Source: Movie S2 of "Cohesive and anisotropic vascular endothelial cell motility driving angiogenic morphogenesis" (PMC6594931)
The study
The authors culture rectangular explants of mouse thoracic aorta in type I collagen gel with VEGF (50 ng/ml, uniform in the medium). Endothelial cells form a sheet around the explant, and multicellular sprouts grow out from it. The authors film and track individual cells in the sprouts and compare their motion with a mathematical model.

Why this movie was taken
It follows a single selected endothelial cell in one sprout still connected to its basal sheet. Single fluorescence panel: grey/white is SYTO 16, a live nuclear dye used to label endothelial nuclei. The red dot marks the tracked nucleus (its centroid) and the blue line its trajectory, from an automated tracking system with manual correction. Confocal, 10x air objective. In the study, images were taken every 3 or 5 min over 36 h; the interval for this movie is not stated. No clock or scale bar is visible in the frames seen. The basal sheet is probably at the left (not labelled).

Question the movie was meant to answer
How does an individual endothelial cell move along a sprout over time, relative to the sprout and to its neighbours?

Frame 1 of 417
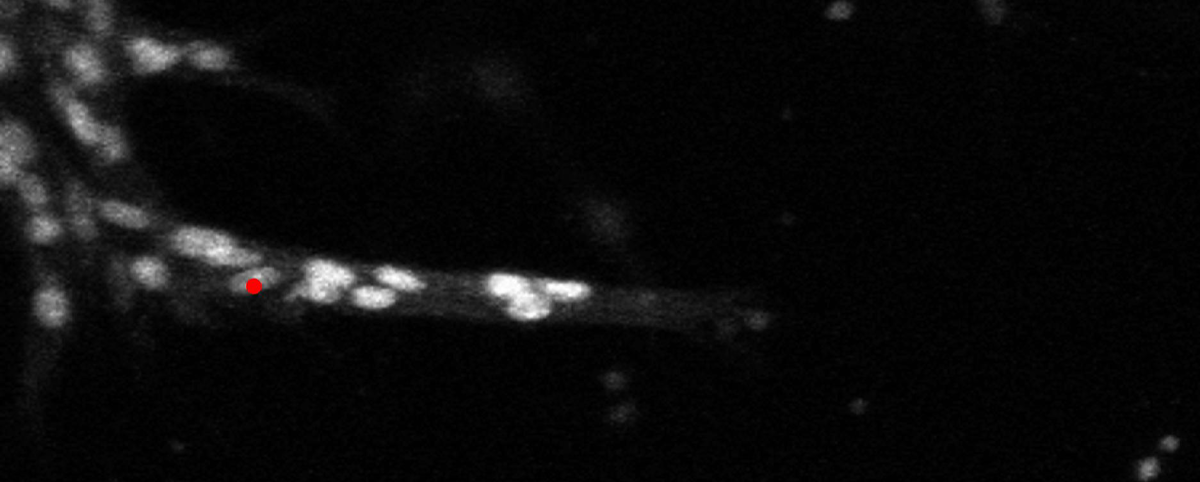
Endothelial cells from the aortic wall are invading collagen as a multicellular sprout that is still joined to its probable basal sheet, where nuclei crowd together and a second, shorter sprout also emerges. In other angiogenesis models, VEGF stimulates endothelial migration and proliferation, tip cells extend protrusions and pull on the matrix, and followers stay coupled through VE-cadherin junctions while still able to change places. Because VEGF is uniform in the medium here, no imposed gradient points outward; direction probably comes from the sprout's shape, the matrix, cell contacts, or gradients the cells make themselves.

The sprout is already established. Its nuclei are mostly elongated along its axis, as expected of cells confined and polarised in a narrow cord, and they sit in clusters separated by nucleus-poor stretches. Faint SYTO 16 signal, probably dye bound to cytoplasmic RNA, continues well beyond the foremost bright cluster, so the leading cells probably extend long processes ahead of their nuclei. The dim bodies in the gel could be other aortic cells or debris.

The tracked cell lies near the sprout base, behind several others. With no trajectory yet, the test is whether it keeps its rank, overtakes neighbours, or turns back toward the sheet.

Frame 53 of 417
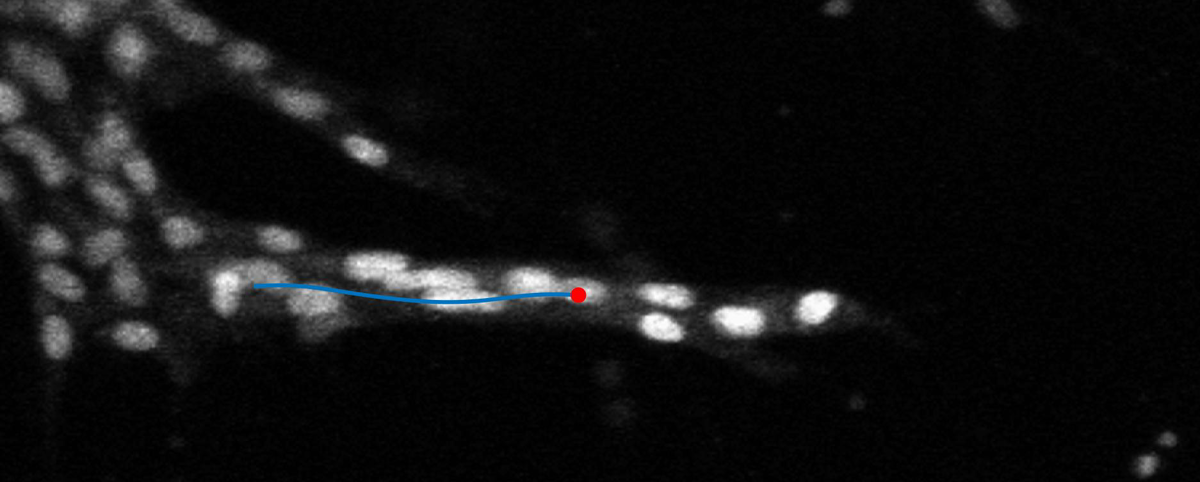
The tracked endothelial cell has climbed the sprout from near its base, moving persistently outward at a nearly steady pace with no reversal or long pause. It gained on its neighbours: it threaded through the middle cluster and now sits at its front, with about four nuclei ahead instead of seven or so. Cells are therefore exchanging rank within the cord, which in other sprouts depends on continual VE-cadherin junction remodelling.

The leading group bunched, then spread out as one nucleus moved quickly into the previously nucleus-poor forward stretch. The faint tip advanced less than the nuclei, so the cells are partly filling a protrusion already laid down. A side process near the front suggests the leaders are probing a second direction.

Nuclei from the sheet also fill in behind, and the second sprout lengthens with nuclei in file, so migration and recruitment probably drive much of this growth, although division cannot be excluded.

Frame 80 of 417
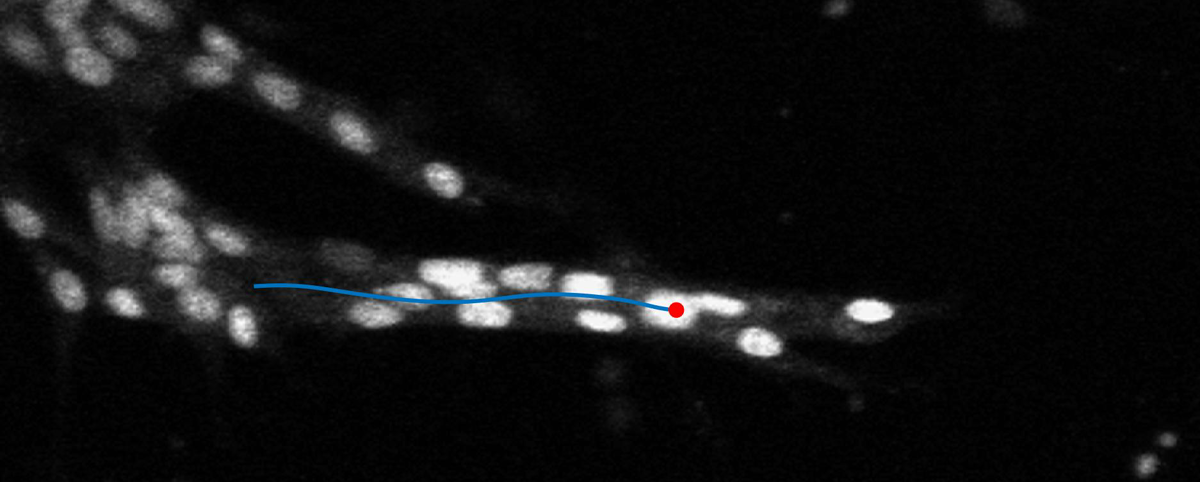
The leading cells stop moving as a column: they exchange rank, and one turns back. The second-ranked nucleus stalls, then drifts toward the sheet past two neighbours until it lies against the tracked cell, which has just drawn level with or slightly past it, leaving about three nuclei clearly ahead. A second reversal occurs behind: a follower that had stalled in the middle cluster slips out of it and heads toward the base. With VEGF uniform, these reversals fit direction set locally by contacts or intrinsic repolarisation, although a nucleus can also slide back within a long cell whose front stays anchored.

The tracked cell still moves only outward, but slows to roughly half its starting pace as it closes on this cluster. Crowding or junctional drag is a plausible cause, though a follower behind it continues faster.

The foremost nucleus advances alone, opening a gap behind it, while another heads into the lengthening side process, supporting an incipient fork. At the base, sheet nuclei converge into a dense crowd, leaving a nucleus-poor stretch just inside the sprout: recruitment continues, but entry is uneven. No division is evident.

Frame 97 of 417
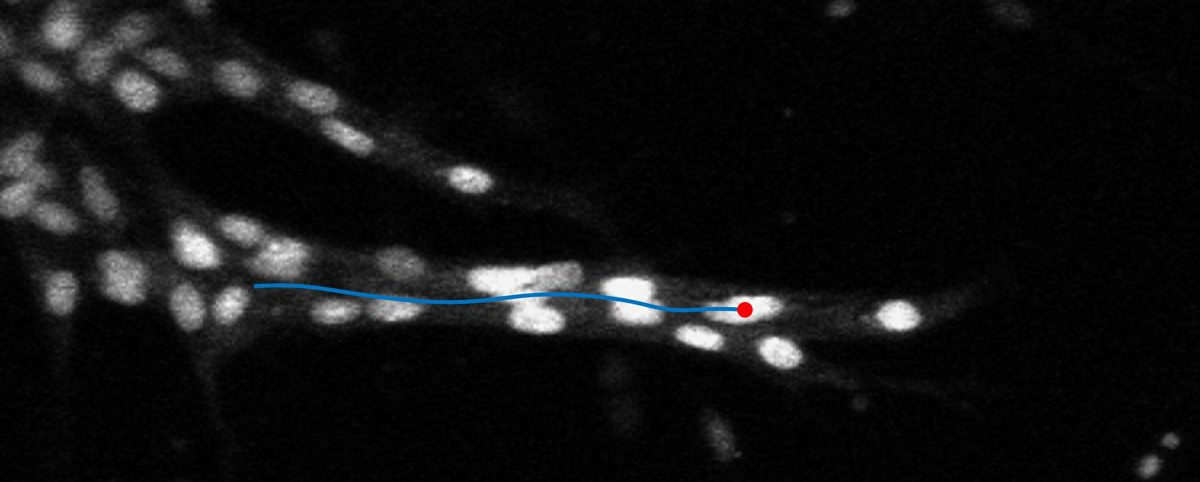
The tracked endothelial cell regains speed inside the crowded lead group, while cells beside it travel the other way. Its nucleus moves outward continuously, faster towards the end, and draws level with the one ahead, which had advanced and then stalled. It now overlaps that nucleus, leaving the foremost cell clearly in front and another in the side process.

The cell that turned back probably keeps retreating past an outward-moving follower, then settles beside an upper neighbour. Near the base, the follower that left the middle cluster slides over a lower nucleus and emerges on its sheet side, still retreating at a pace close to the tracked cell's outward one, so their separation is sliding rather than division. Such opposite motion in one cord, under uniform VEGF, argues against crowding alone setting speed and fits cell-by-cell polarity, with junctions loose enough to let neighbours slide.

The foremost nucleus pauses, then resumes slowly, perhaps limited by invasion of new collagen. The basal crowd loosens and some of its nuclei enter the sprout, renewing recruitment. A dim nucleus leaves the sprout's underside into the gel at about twice the tracked cell's pace, perhaps a non-endothelial cell passing beneath. The second sprout's leading cell extends a faint process towards this one; contact is not evident.

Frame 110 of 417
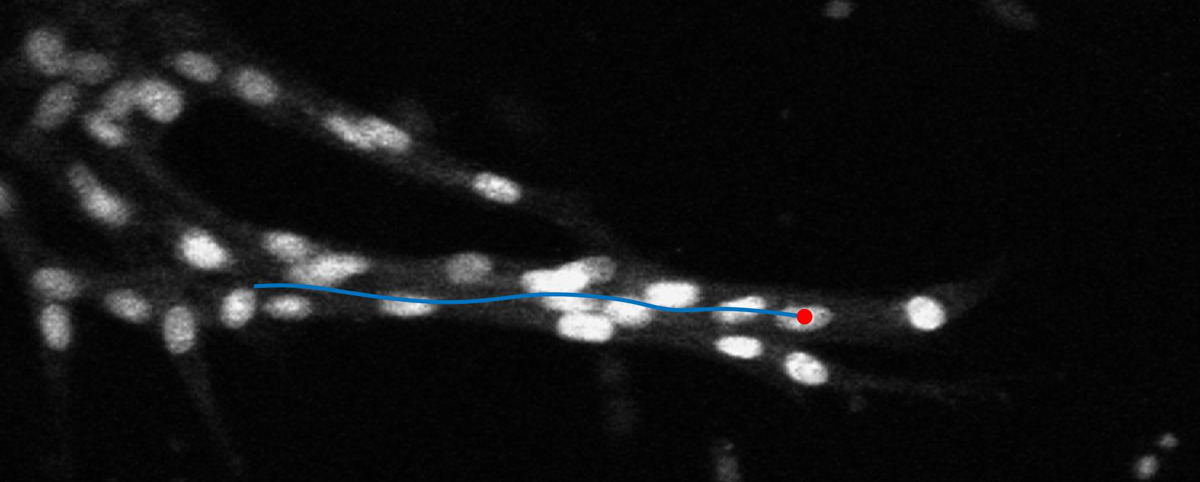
The tracked endothelial cell overtakes the neighbour it had just reached, rising to second rank in the main sprout. Its nucleus keeps moving outward, slowing slightly towards the end, while the neighbour stays almost still. The foremost nucleus advances more slowly, so the gap narrows. Rank therefore changes because adjacent cells move at different speeds, probably sliding at different depths or along remodelled junctions.

The same unevenness runs through the cord. Of the paired nuclei behind, the upper moves outward while the lower, possibly the cell that retreated earlier, holds its place and the middle cluster closes on it. Near the base, one nucleus drifts back towards the sheet as others advance into the sprout, so reversal is not confined to the leading group.

In the second sprout, a follower draws level with the nucleus ahead and probably passes it, although they overlap. The leader's faint process now appears to meet this sprout's edge, possibly an early anastomosis, but nuclear dye cannot establish a junction.

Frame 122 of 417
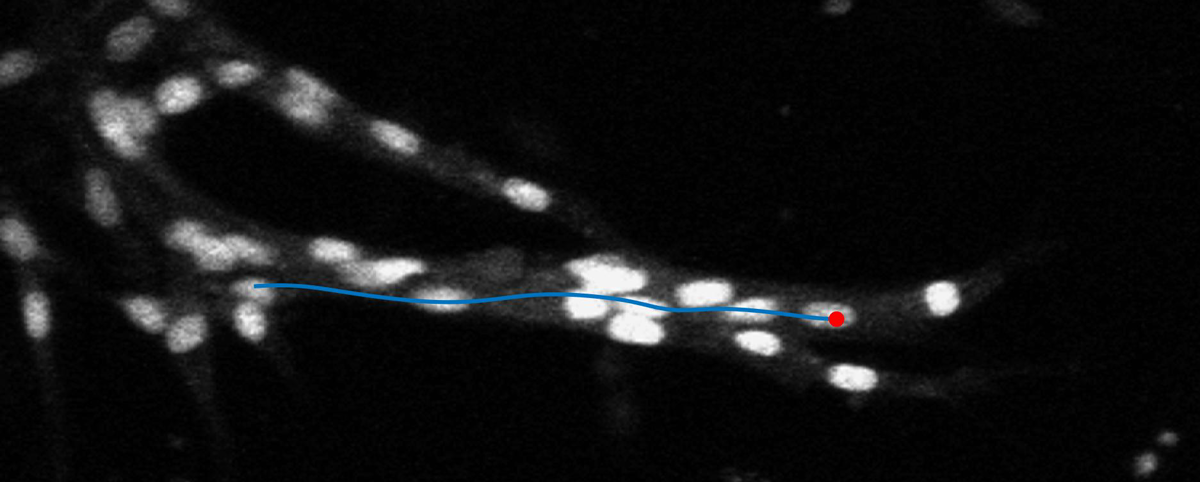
The endothelial cells at the front are splitting into two paths, and the tracked cell stays on the main one. The foremost nucleus advances slowly and veers along its curving process, whose faint tip now reaches further out. The leader of the side process moves faster and away from it, so the fork is becoming a true branch. The tracked cell holds second rank and closes slightly on the leader at a steady pace, well below its average; the neighbour it overtook now creeps outward behind it.

The middle cluster moves outward faster than the tracked cell, its lower nucleus drawing level with a slower one inside. One nucleus behind it dims and broadens, probably by leaving focus.

Reversals continue elsewhere. Near the base, one nucleus slides back towards the sheet while others arrive along the edge between the sprouts. In the second sprout, one of the paired nuclei turns back and meets an advancing follower, while its leader nears the main sprout. Direction therefore still differs cell by cell.

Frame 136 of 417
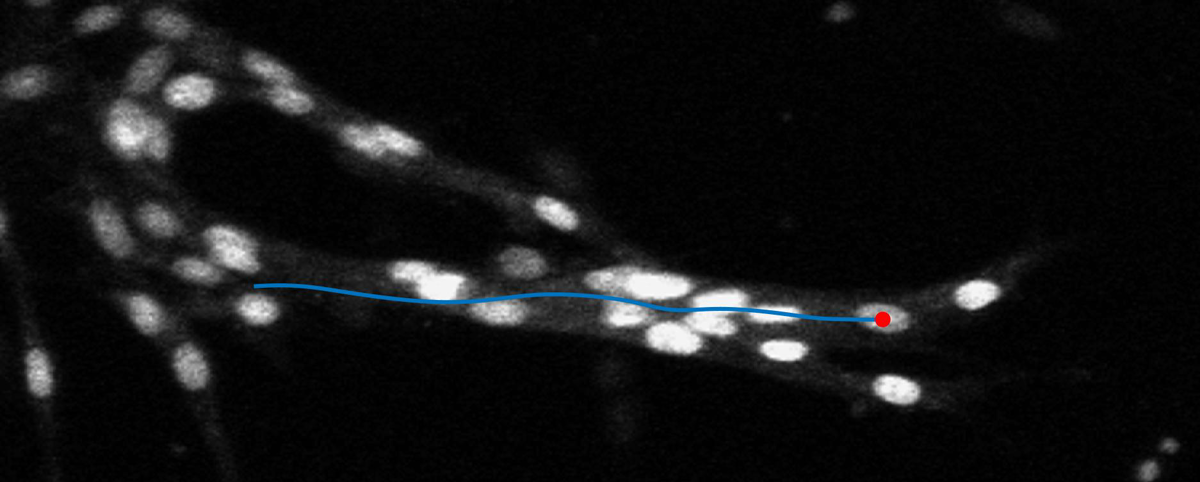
The tracked endothelial cell is closing on the sprout leader, mainly because the leader slows. Its nucleus moves outward without reversal, slightly faster than before but still below its long-run average. The foremost nucleus decelerates and elongates along its curved process, whose faint tip gains little, so this cell is probably filling its existing protrusion rather than opening new collagen. The side-branch leader advances about as fast as the tracked cell and keeps diverging.

Mixing continues behind. An inner nucleus of the middle cluster, the slower one last time, now slips past its lower neighbour into the lead group, so speed is not a fixed property of a cell. Followers nearer the base move fastest, while one or two nuclei at the entrance seem to drift back, leaving a gap in recruitment. The dim nucleus sharpens again, supporting focal drift.

In the second sprout, one follower reaches an almost stationary nucleus. Its leader moves down the faint bridge towards the main sprout, making anastomosis likelier, though junctions and lumen remain unseen.

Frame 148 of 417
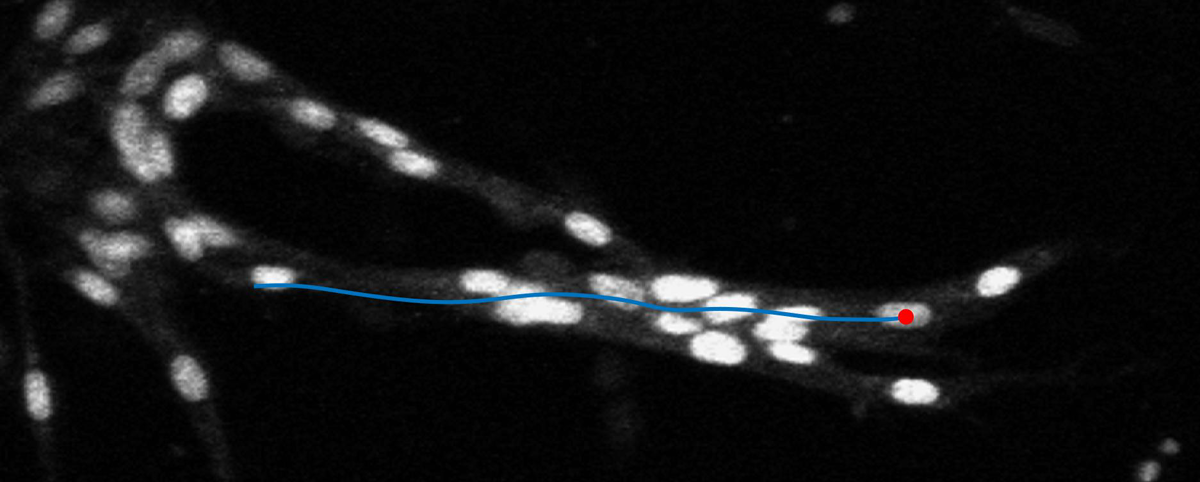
The tracked endothelial cell is stalling while cells behind it speed up, so the lead group is compacting. Its nucleus still moves only outward, but each step shrinks until it barely advances, and its pace averages under half its long-run mean. The leader advances about as far, so the gap no longer closes. The side-branch leader also slows, and its follower nearly stops. Shared slowing of the front cells suggests a local limit, perhaps resistance from collagen, though weakened polarity is possible.

Behind them, the inner nucleus that slipped forward earlier travels about three times as far and wedges in among slower neighbours. In the trailing cluster, another accelerates, crosses from the upper to the lower edge and overlaps the nucleus there. Followers thus keep moving through the cord, using space already opened.

At the entrance, one nucleus retreats towards the sheet as another swings into the sprout. In the second sprout, two nuclei overlap, then separate, probably having passed each other, while its leader continues steadily towards the main sprout.

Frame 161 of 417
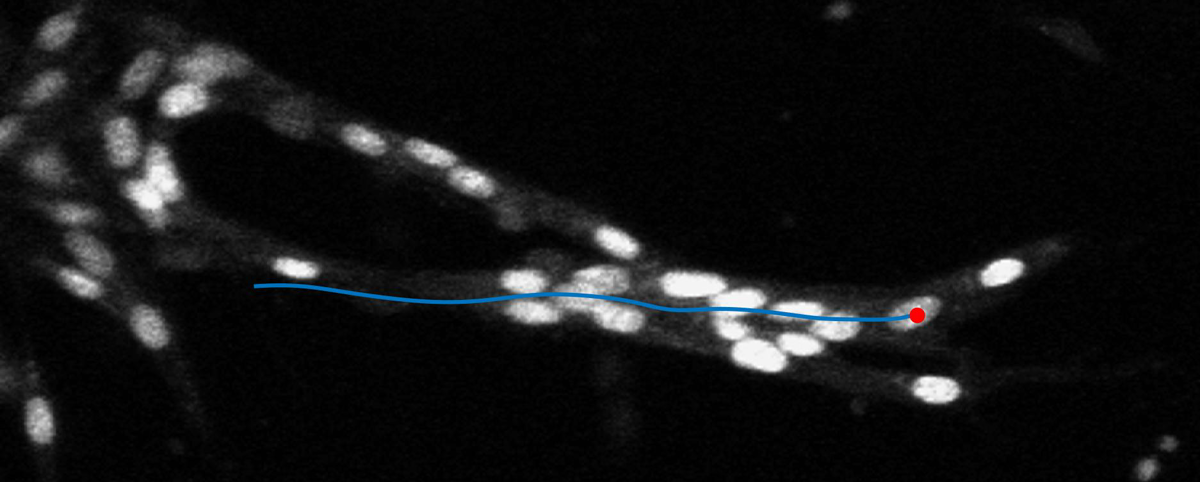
The main sprout's front remains nearly stalled while cells behind it push forward. The tracked endothelial cell creeps outward without closing on the leader, but its nucleus tilts toward the leader's curving process, suggesting it is aligning with that branch. The leader's faint tip barely extends, whereas the side-branch leader moves about twice as far as the tracked cell. Slowing is therefore no longer shared by both branches, which weakens a common collagen limit and favours local or cell-intrinsic control.

In the middle cluster, one nucleus slips between two near-stationary neighbours to sit just behind the tracked cell, while two others pass below slow upper cells. In the trailing cluster, an overlapping pair separates, probably by sliding, as an adjacent dim nucleus drifts back.

At the entrance, the cell that had swung in keeps moving outward, but nuclei behind it retreat toward the sheet between the sprouts. This leaves a gap, so approach to the entrance is reversible. The second sprout's three-cell file advances together, faster than its leader, whose nucleus now nearly abuts the main sprout.

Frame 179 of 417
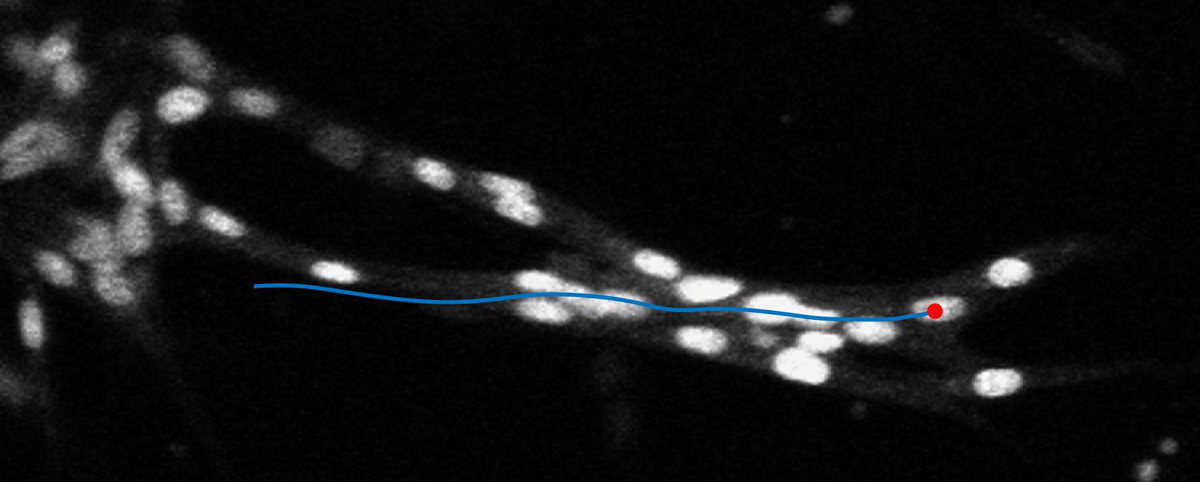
The side-branch leader is now driving extension, while the main-branch leader has almost stopped, so the two branches elongate independently. The main leader's nucleus barely shifts and rounds up, although its faint process seems to reach slightly further. The side leader speeds up mid-interval, travels several times farther than the tracked endothelial cell, and passes it along the sprout axis. The tracked cell creeps outward steadily, at about a quarter of its average pace, and narrows the gap to its stalled leader without changing rank in that branch.

Followers still compact the front. A trailing-cluster cell breaks away along the lower edge, moving fastest, while its former neighbours hardly advance.

Recruitment resumes as nuclei from the sheet enter both sprouts. Below them, a nucleus in a short spur retreats to the sheet while a faint process remains, suggesting that nuclear and protrusive movements can separate. In the second sprout, a follower catches the next cell. Its leader now nearly touches a main-sprout nucleus, strengthening the case for anastomosis, although a junction remains unproven.

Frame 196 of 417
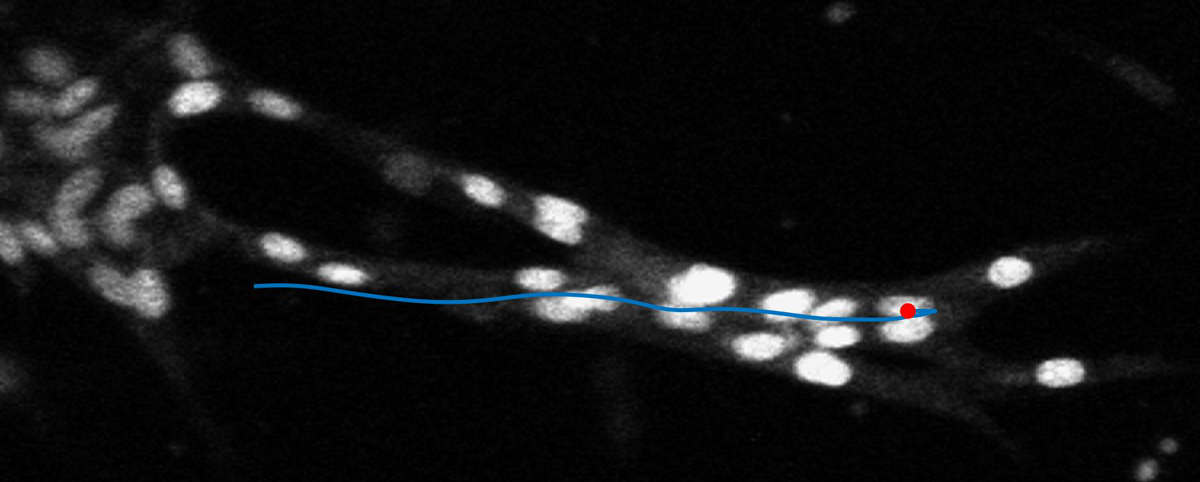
The tracked endothelial cell reverses for the first time. Its nucleus stalls, then drifts back toward the sheet with growing speed, while the follower that had slipped in behind it advances until the two lie side by side; the neighbour it overtook earlier also creeps outward further back. Rank within this branch is therefore reversible even for a cell that had been persistently outward-moving. With VEGF uniform, repolarisation or contact with the crowded followers could cause this; alternatively, only the nucleus is sliding back inside a cell whose front stays anchored, which a nuclear dye cannot exclude.

The stall is not sprout-wide. The main leader stays fixed, but the side-branch leader keeps advancing and becomes the outermost cell, and most nuclei behind the tracked cell creep outward. A trailing-cluster cell slips further ahead of its barely moving companions.

The second sprout's leader moves within the main sprout's outline and overlaps a nearly stationary nucleus there, with its followers advancing behind. This further supports anastomosis, though not a junction or lumen.

At the entrance, one follower closes on a slow cell ahead, while sheet nuclei rearrange without entering, leaving a gap.

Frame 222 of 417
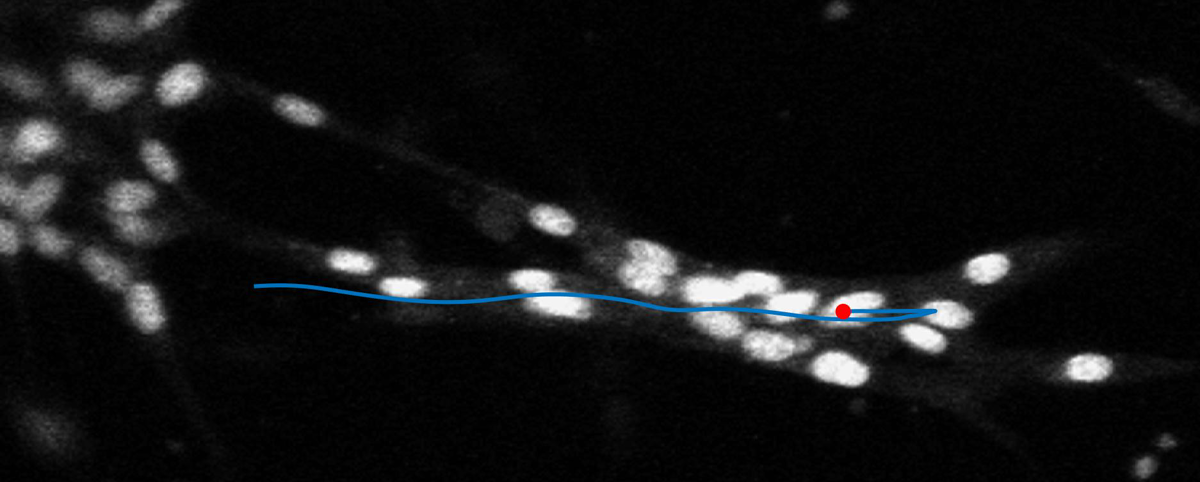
The tracked endothelial cell sustains its reversal, so this is a lasting change of direction rather than a jitter. Its nucleus heads steadily back toward the sheet at about two-thirds of its former average outward pace, ending overlapped with the neighbour it had once overtaken, which creeps outward past it. The follower beside it advances, then stalls at the fork, and a second one slips beneath and overtakes it, so its rank falls from second to fourth or fifth. Opposite motion within one cord fits individual polarity switching better than a sprout-wide push or pull; the long retreat favours whole-cell reversal, though nuclear sliding remains possible.

The main leader, previously fixed, now also drifts back slowly, perhaps through weakening adhesion or recoil of its branch. The side-branch leader advances, then slows.

The second sprout's leader emerges ahead of the larger nucleus it had overlapped and continues along the main cord's upper edge. Its paired followers reach the confluence and another closes in behind, so the cords now share cells, though no lumen is resolvable. Cells advance along the main base while sheet nuclei rearrange without entering, so the supply gap widens.

